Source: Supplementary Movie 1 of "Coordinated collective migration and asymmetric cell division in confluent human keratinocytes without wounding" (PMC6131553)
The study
The authors grow HaCaT cells, a human epidermal keratinocyte line, as confluent two-dimensional sheets, remove serum to make them quiescent, then give serum back and follow cell behaviour by large-scale live imaging. No scratch or cell-free gap is made.

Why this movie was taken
It is the basic large-area recording of a re-stimulated sheet. The cells stably express mCherry-Histone H2B, which labels nuclei, and were starved of serum for 2 days before serum was added. Wide-field microscope, 20x air objective; each frame is a mosaic stitched from 10 x 10 adjacent fields, so tile seams may show. Single panel in a blue-to-yellow colour scale, probably signal intensity (the paper gives no colour key for this movie). The curved edge at lower left is probably the well boundary. Imaging began 1 h after serum addition; the printed clock starts at 0 min, and shown frames are 96 min apart, over 38.4 h. Scale bar 1 mm.

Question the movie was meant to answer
After serum is returned, do cells in an intact confluent sheet move, and if so when, where, and in what pattern?

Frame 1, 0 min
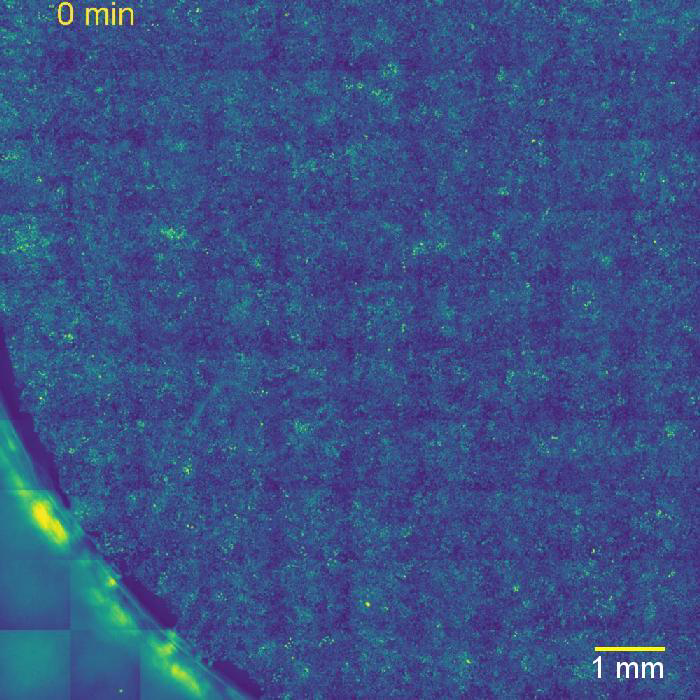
The system is a continuous sheet of human keratinocytes, each held to its neighbours by cadherin junctions and to the dish by integrins, with mCherry-H2B marking every nucleus. In confluent epithelia, crowding and contact normally restrain migration, and two days without serum should have removed most growth-factor drive, leaving the cells quiescent. Serum returns EGF-receptor ligands, lysophospholipids and other signals that, in other work, reactivate ERK, Rho and Rac, and so actomyosin, protrusion and cell-cycle entry. The experiment asks whether that chemical cue alone can mobilise cells that have no wound to fill, and whether junctions then couple them into shared flows.

One hour after serum, the sheet looks uniform: nuclei fill the dish as a fine speckle, with no large gaps in the interior and no visible streams or large-scale alignment, though a single frame cannot show motion. Patches of stronger H2B signal are probably denser groups or high-expressing clones, and isolated bright points may be condensed mitotic or dying nuclei. Beside the well wall, the sheet ends at a ragged margin bordering a narrow strip without nuclei. This is probably cell-free, so the cells there may have a free edge, and any movement must be judged separately from that deep in the sheet.

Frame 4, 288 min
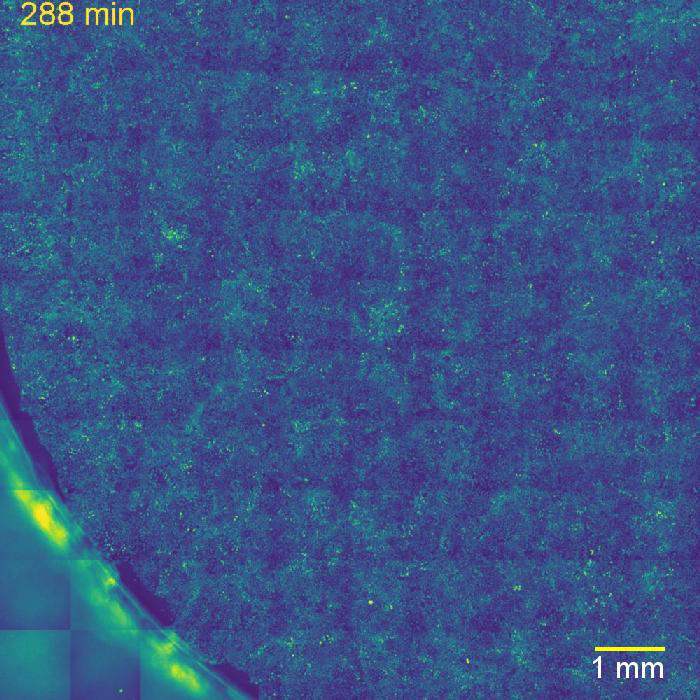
The sheet spends nearly all of this interval in a lag phase, and the lag is just ending. For the first three hours of recording the keratinocytes drift at only about 1-3 µm/h; in the last 96 min the typical speed rises to roughly 7 µm/h, and to about 17 µm/h in the liveliest regions. Even so, most cells end less than two cell widths from where they began, so compact groups of bright nuclei keep their places. The ragged margin barely moves, so the possible free edge is not leading an invasion.

Some other bright groups fade or loosen and the nuclear pattern looks slightly patchier by the end, which could be the first local rearrangements, though focus or H2B brightness could contribute.

In other work on the same cell line, serum raises traction and intercellular tension within 10-30 min, yet sheets start to move only at 5-8 h (PMC9371707). The delay is therefore probably not the time needed to switch on contraction; slower remodelling of actin and adhesions, or the time neighbours need to agree on a direction, are likelier.

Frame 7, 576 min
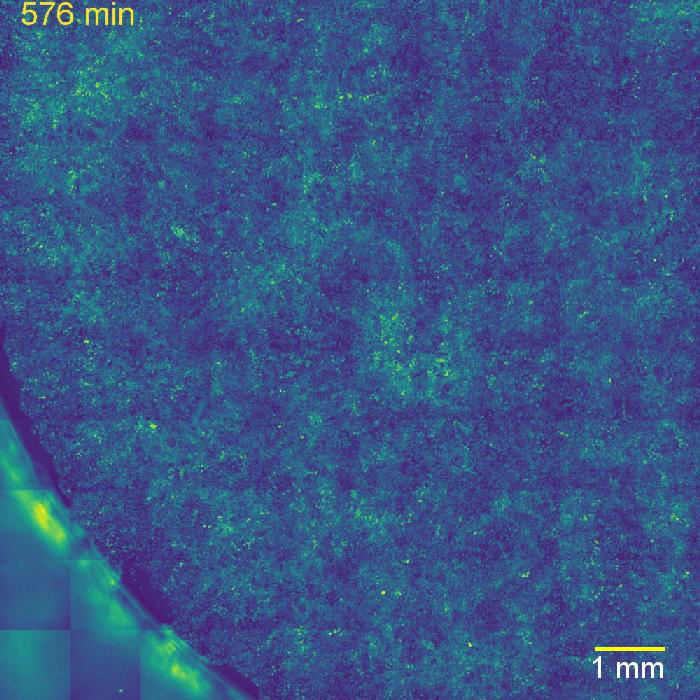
The keratinocytes leave the lag phase and begin to move together, six to eleven hours after serum returned. Typical speed climbs from about 20 to 45 to 55 µm/h over the three steps, so most of the rise comes early, and recognisable groups of bright nuclei shift by about 80-220 µm. Neighbouring nuclei travel as patches, as expected if cadherin junctions transmit actomyosin pulling between cells.

Direction differs by region: groups 1-2 mm from the well wall drift inward, those above the centre move toward it, and those below move the opposite way. Patches followed through the deep bright group lose about a fifth of their area while H2B signal there strengthens, so cells are genuinely being gathered, though focus or expression may add to the brightness.

The margin does not lead. Rim cells move inward at only about 10 µm/h while cells farther in move near 50 µm/h, nuclei just inside the edge thin out, and one cell-free pocket widens by roughly 80-150 µm. The edge is being pulled back by the sheet, which argues strongly against free-edge invasion: the confluent layer stretches near the wall and compresses deeper in.

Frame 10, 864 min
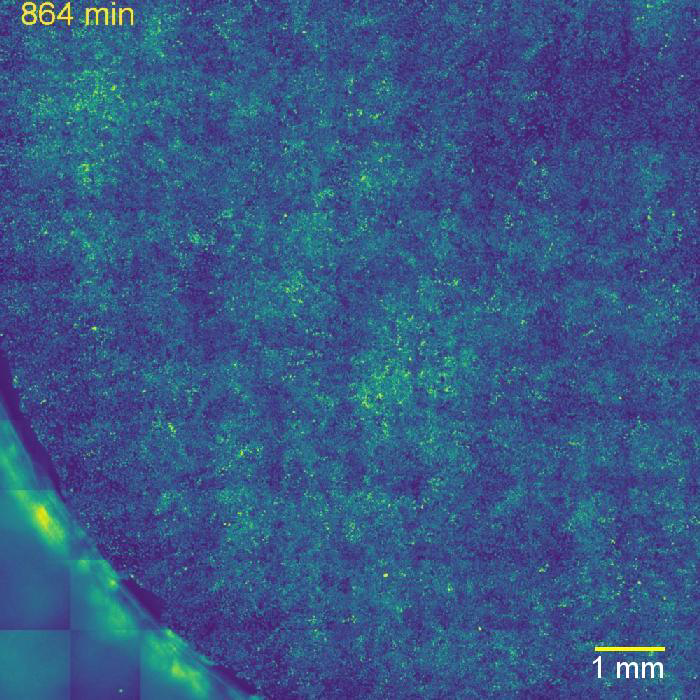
The keratinocytes are now in sustained collective flow at its fastest, ten to fifteen hours after serum returned. Typical speed tops out near 56 µm/h early in the interval and has eased to about 50 µm/h by its end. Groups near the well wall travel about 240 µm inward, and neighbours keep their arrangement, as expected of mechanically coupled cells. Cells above the centre cover a similar 250-290 µm toward it, while those below move up at about the same pace, so the sheet is squeezed from several sides. Patches followed into the deep bright group have shrunk to about two thirds of their starting area, and that group gathers into a rounder patch, supporting regional compression.

The margin now advances by roughly 30-140 µm, in places only regaining ground lost earlier, and sparse nuclei occupy part of the pocket by the wall. Because cells farther in move the opposite way, the rim is being stretched and thinned between outward spreading and inward pull. Edge invasion therefore occurs, but cannot explain the inward flow.

Cell division is a weaker explanation, since coherent displacement needs no new cells, though mitoses cannot be resolved here.

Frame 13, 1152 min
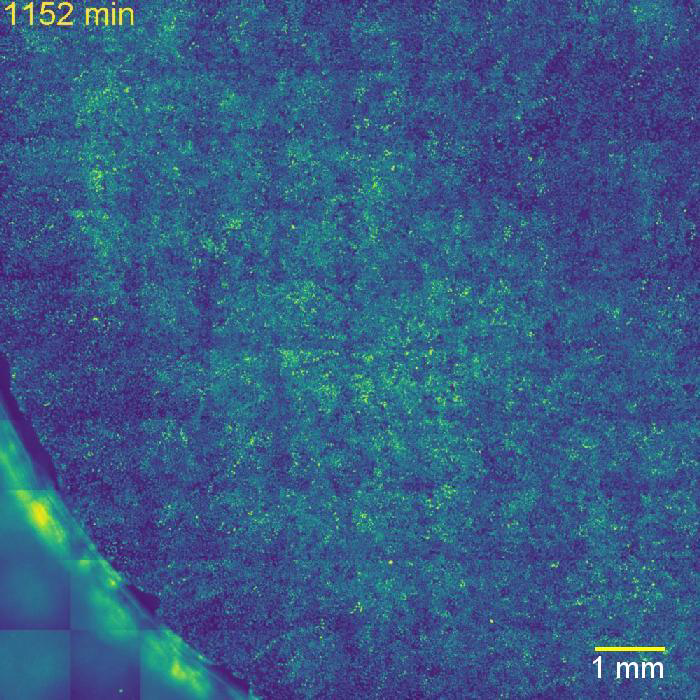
The keratinocytes still flow as a coupled sheet 15 to 20 hours after serum returned, but the flow is slowing and turning. Typical speed falls from about 46 to 37 µm/h (roughly 190 µm travelled), while headings become more alike: cells from above and below the centre bend into a shared drift away from the wall. A model of serum-activated HaCaT sheets reproduces such ordering if each cell turns its propulsion toward the direction in which it is being carried (PMC11023523).

Nearer the wall the inward flow is ending. Cells 1-2 mm in, which began the interval moving inward, swing until they run along the wall and lean slightly toward it, and cells within about 0.9 mm end by creeping toward the wall at roughly 10 µm/h. Cells more than 2 mm in still move inward, so the band between is stretched: followed patches near the wall are now about a third larger than at the start, matching the wider zone of dim, sparse nuclei. The pockets narrow by only about 50-80 µm where they narrow at all.

The deep bright patch loosens and broadens as its tracked area stops shrinking. Compression has therefore stalled there; part of its outline follows a tile seam, so brightness alone is not a clean measure of density.

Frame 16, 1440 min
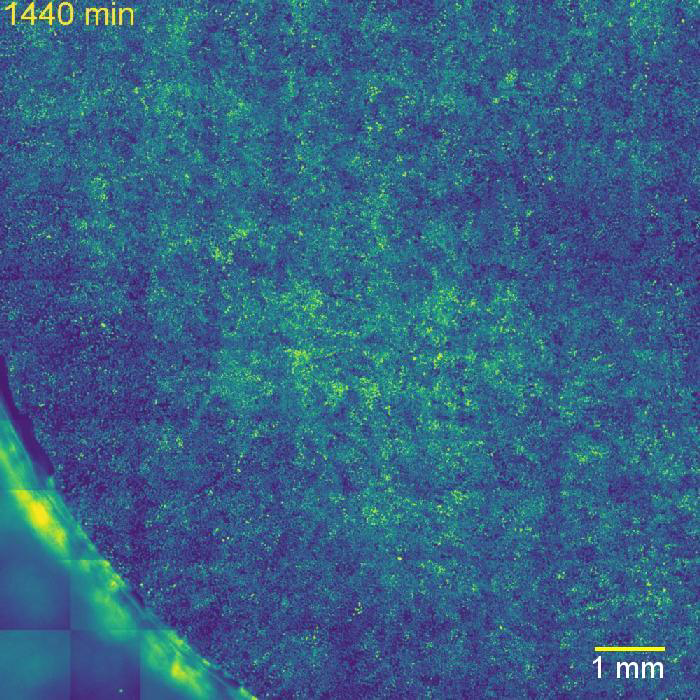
The keratinocytes near the wall reverse their flow, 20 to 25 hours after serum returned. Cells 1-3 mm in, which had streamed inward, now move back toward the wall, slowly at first and then at about 25 µm/h; by the end roughly nine tenths of that region is heading outward. They get there by swinging round rather than halting, since typical local speed stays above 20 µm/h, so this is a redirection and not an arrest. Below the centre, cells stop approaching it and turn sideways, then away. Above the centre they still come toward it, covering about 160 µm, and average speed across the sheet eases only from 35 to 31 µm/h.

In other HaCaT sheets re-stimulated with serum, flow toward the well centre also reverses late, which its authors read as relief of crowding built up there (PMC11023523). That fits the conspicuous H2B-bright patches in this interior, but elastic recoil of the stretched rim is another possibility, and the movie reports neither force nor polarity.

Beside the wall the smaller cell-free pocket nearly closes and the larger one narrows slightly. Rim cells are no longer pulled inward; the neighbouring sheet now travels toward the wall with them.

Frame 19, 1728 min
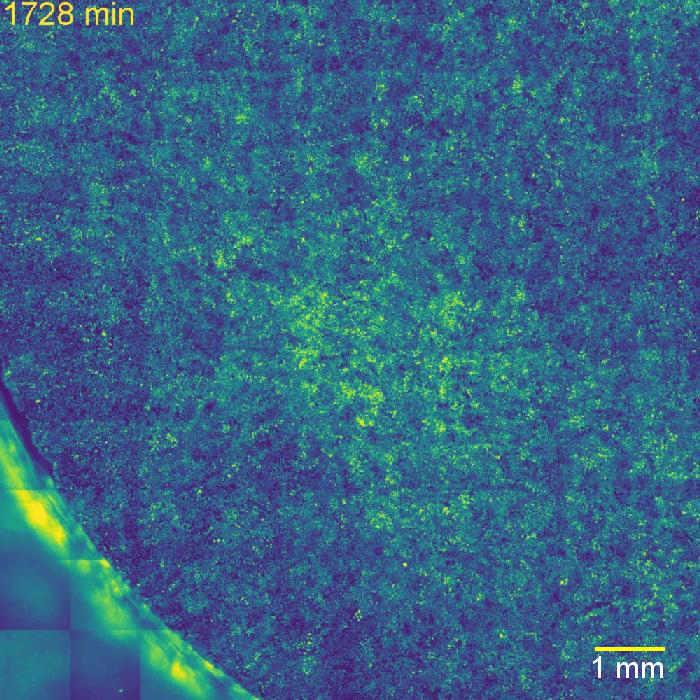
The sheet is spreading back out as it slows, 25 to 30 hours after serum returned. Typical speed falls from about 28 to 19 µm/h, and most groups travel 80-120 µm. Nearly all cells 1-3 mm from the wall now move toward it at roughly 20-30 µm/h, and cells below the centre, which earlier rose to meet the others, move away from it at 20-25 µm/h. Groups above the centre still drift toward it but increasingly sideways. The early squeeze has thus become an outward fan over the half of the sheet facing the wall, with tissue just below the centre being stretched; this fits a return of cells from a crowded interior toward the thinned rim.

The compressed centre does not re-expand measurably. Instead H2B-bright nuclei there form tighter clumps separated by dimmer areas, and one cluster just below the centre brightens steadily. Local packing could do this; serum-driven division could also add nuclei, since mitoses surge 24-30 h after serum in this cell line (PMC9371707), and focus or reporter level remain possible.

By the wall, the remaining cell-free pocket narrows by about 30-80 µm and its upper end fills, as rim and neighbouring sheet advance together.

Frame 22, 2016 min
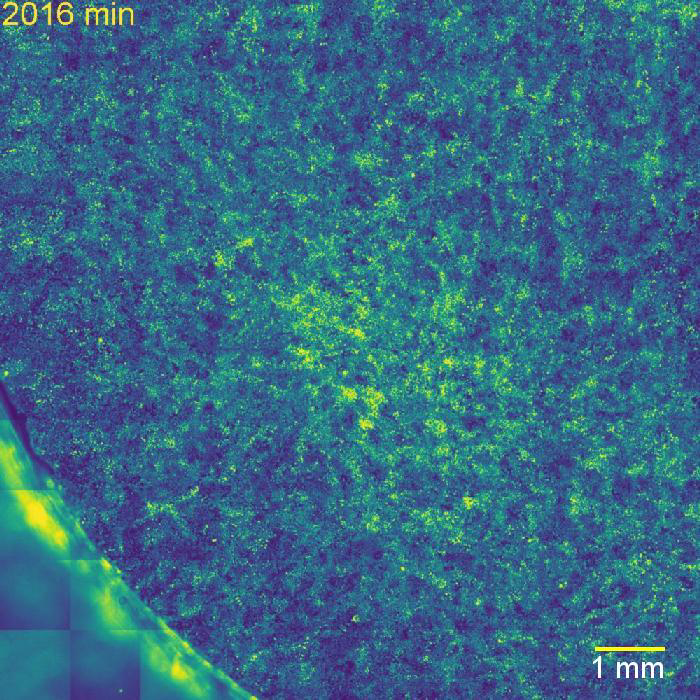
The keratinocyte sheet loses almost all of its remaining flow, 30 to 35 hours after serum returned. Typical speed drops from about 13 to 5 µm/h and most groups shift by only 20-60 µm. What remains is the tail of the outward movement, with cells 1-2 mm from the wall still advancing about 50 µm toward it. Neighbouring groups keep their arrangement, as expected of a jammed, junction-linked layer.

Yet nuclear clumps steadily brighten and sharpen in place, and the mottling grows by a similar fraction at the centre, far from it and near the wall. Patches followed through the flow hardly change area meanwhile, so long-range inflow cannot be the cause. Short-range compaction, serum-driven division or local piling-up of cells could contribute, as could reporter accumulation or a change in focus; single nuclei would be needed to decide.

Beside the wall, the remaining pocket narrows by another 10-45 µm. Rim cells are therefore slowing alongside the interior rather than outrunning it, so this interval does not separate crowding from fading serum drive as the reason the sheet stops.

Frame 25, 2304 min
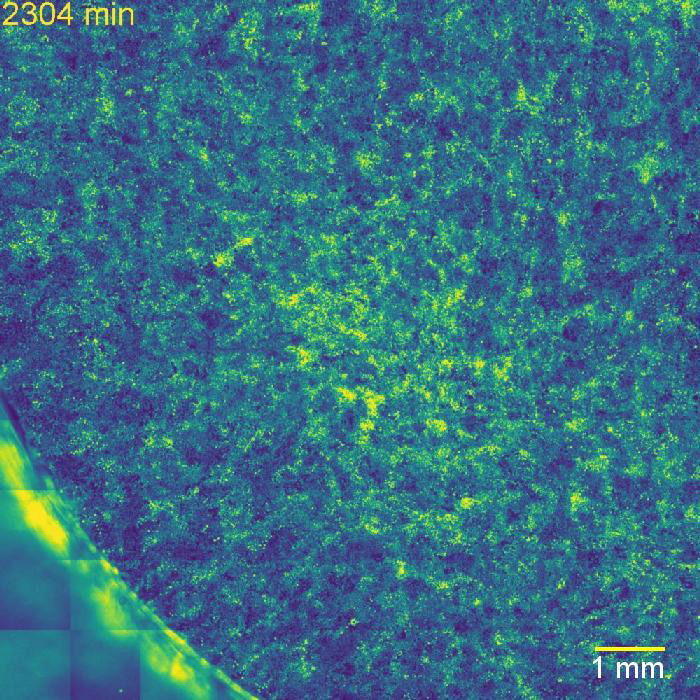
The keratinocyte sheet is now nearly at rest, 35 to 39 hours after serum returned. Typical speed is about 2-4 µm/h and most groups move less than 25 µm, little more than a cell width, so neighbours remain locked together rather than stirring past one another. Several clumps nevertheless brighten or fill out in place, and rounded dim patches between some of them become clearer. This suggests cells packing unevenly over short distances, perhaps with division adding nuclei, though reporter level and focus remain alternatives.

Beside the wall, rim cells close a further 60-95 µm of the last pocket, leaving a thin sliver. They now clearly outpace the interior, as expected if free space sustains motion that crowding suppresses elsewhere.

Over the whole movie, serum mobilised an intact sheet without a wound: a lag of about four to five hours, an inward, converging flow peaking at about 10 to 14 hours, a turn and reversal toward the wall from about 19 hours, then gradual arrest. Because the early flow ran inward, away from available space, and drew the margin back with it, edge invasion was not its driver. Crowding probably helped turn and end it, but fading serum signals could contribute.

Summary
Keratinocytes in this sheet are held to one another by cadherin junctions and to the dish by integrins. Serum probably raises actomyosin contraction and protrusion, and the junctions spread the resulting forces between neighbours. For four to five hours after serum returned, H2B-marked nuclei barely moved; motion was just beginning by clock 288 min. They then travelled as coherent patches (288-576 min), fastest at about 10-14 h after serum (typical speed 56 µm/h). Cells near the wall moved inward and regions above and below the centre converged, compressing patches there to about two thirds of their area while the band near the wall stretched by about a third. The flow then aligned and turned (864-1152 min), and near the wall and below the centre it reversed, so cells moved back toward the wall (about 1150-1900 min). Movement had nearly stopped by 2016-2304 min, while nuclei formed sharper clumps in place. Rim cells filled most of the pockets by the wall. Crowding probably helped turn and stall the sheet, though fading serum signals could contribute.

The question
Yes: cells in the intact sheet move collectively, after a lag. Flow starts near 288 min, is strongest at 480-864 min, turns by 1152 min, reverses over the half of the sheet facing the wall by 1440 min, and fades between 1440 and 2016 min. Motion occurs deep in the interior, in patches millimetres wide: inward and converging first, then a shared drift, then an outward return. One stretch of margin was drawn back as flow began, so edge invasion did not drive it. The movie answers when, where and in what pattern clearly, but only partly answers cause: it shows one sheet with a free edge, no force or polarity readout and no trackable single cells. It has no unstimulated control, but in the paper's companion movies starved or EGFR-inhibited sheets move far less, so serum acting through EGFR is a strong candidate trigger.

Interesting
1. Cells beside the wall became sparse and a pocket widened while cells farther in moved inward (288-1152 min), and rim cells were still closing the last pocket when the interior had stopped (2016-2304 min). The flow stretches the rim, and free space may sustain motion. Moderately sure; test with traction-force maps, nuclear counts, and sheets without an edge.

2. Nuclear clumps and dim gaps sharpened in place while flow died (1728-2304 min), throughout the sheet and without change in the area of tracked patches. This could mean short-range compaction, division or stratification. The pattern is clear, its cause uncertain because focus or reporter level could change; test with confocal stacks, EdU or division blockade, and a second nuclear dye.

3. Cells near the wall swung round and flowed back toward it (1056-1440 min) while those above the centre still approached it. The reversal itself is clear, and matches late reversals reported in other HaCaT sheets (PMC11023523); whether crowding repolarises the cells or a stretched sheet recoils is unknown. Test with polarity markers, tension maps or laser cuts during the turn, varied plating density, and fresh serum during arrest.

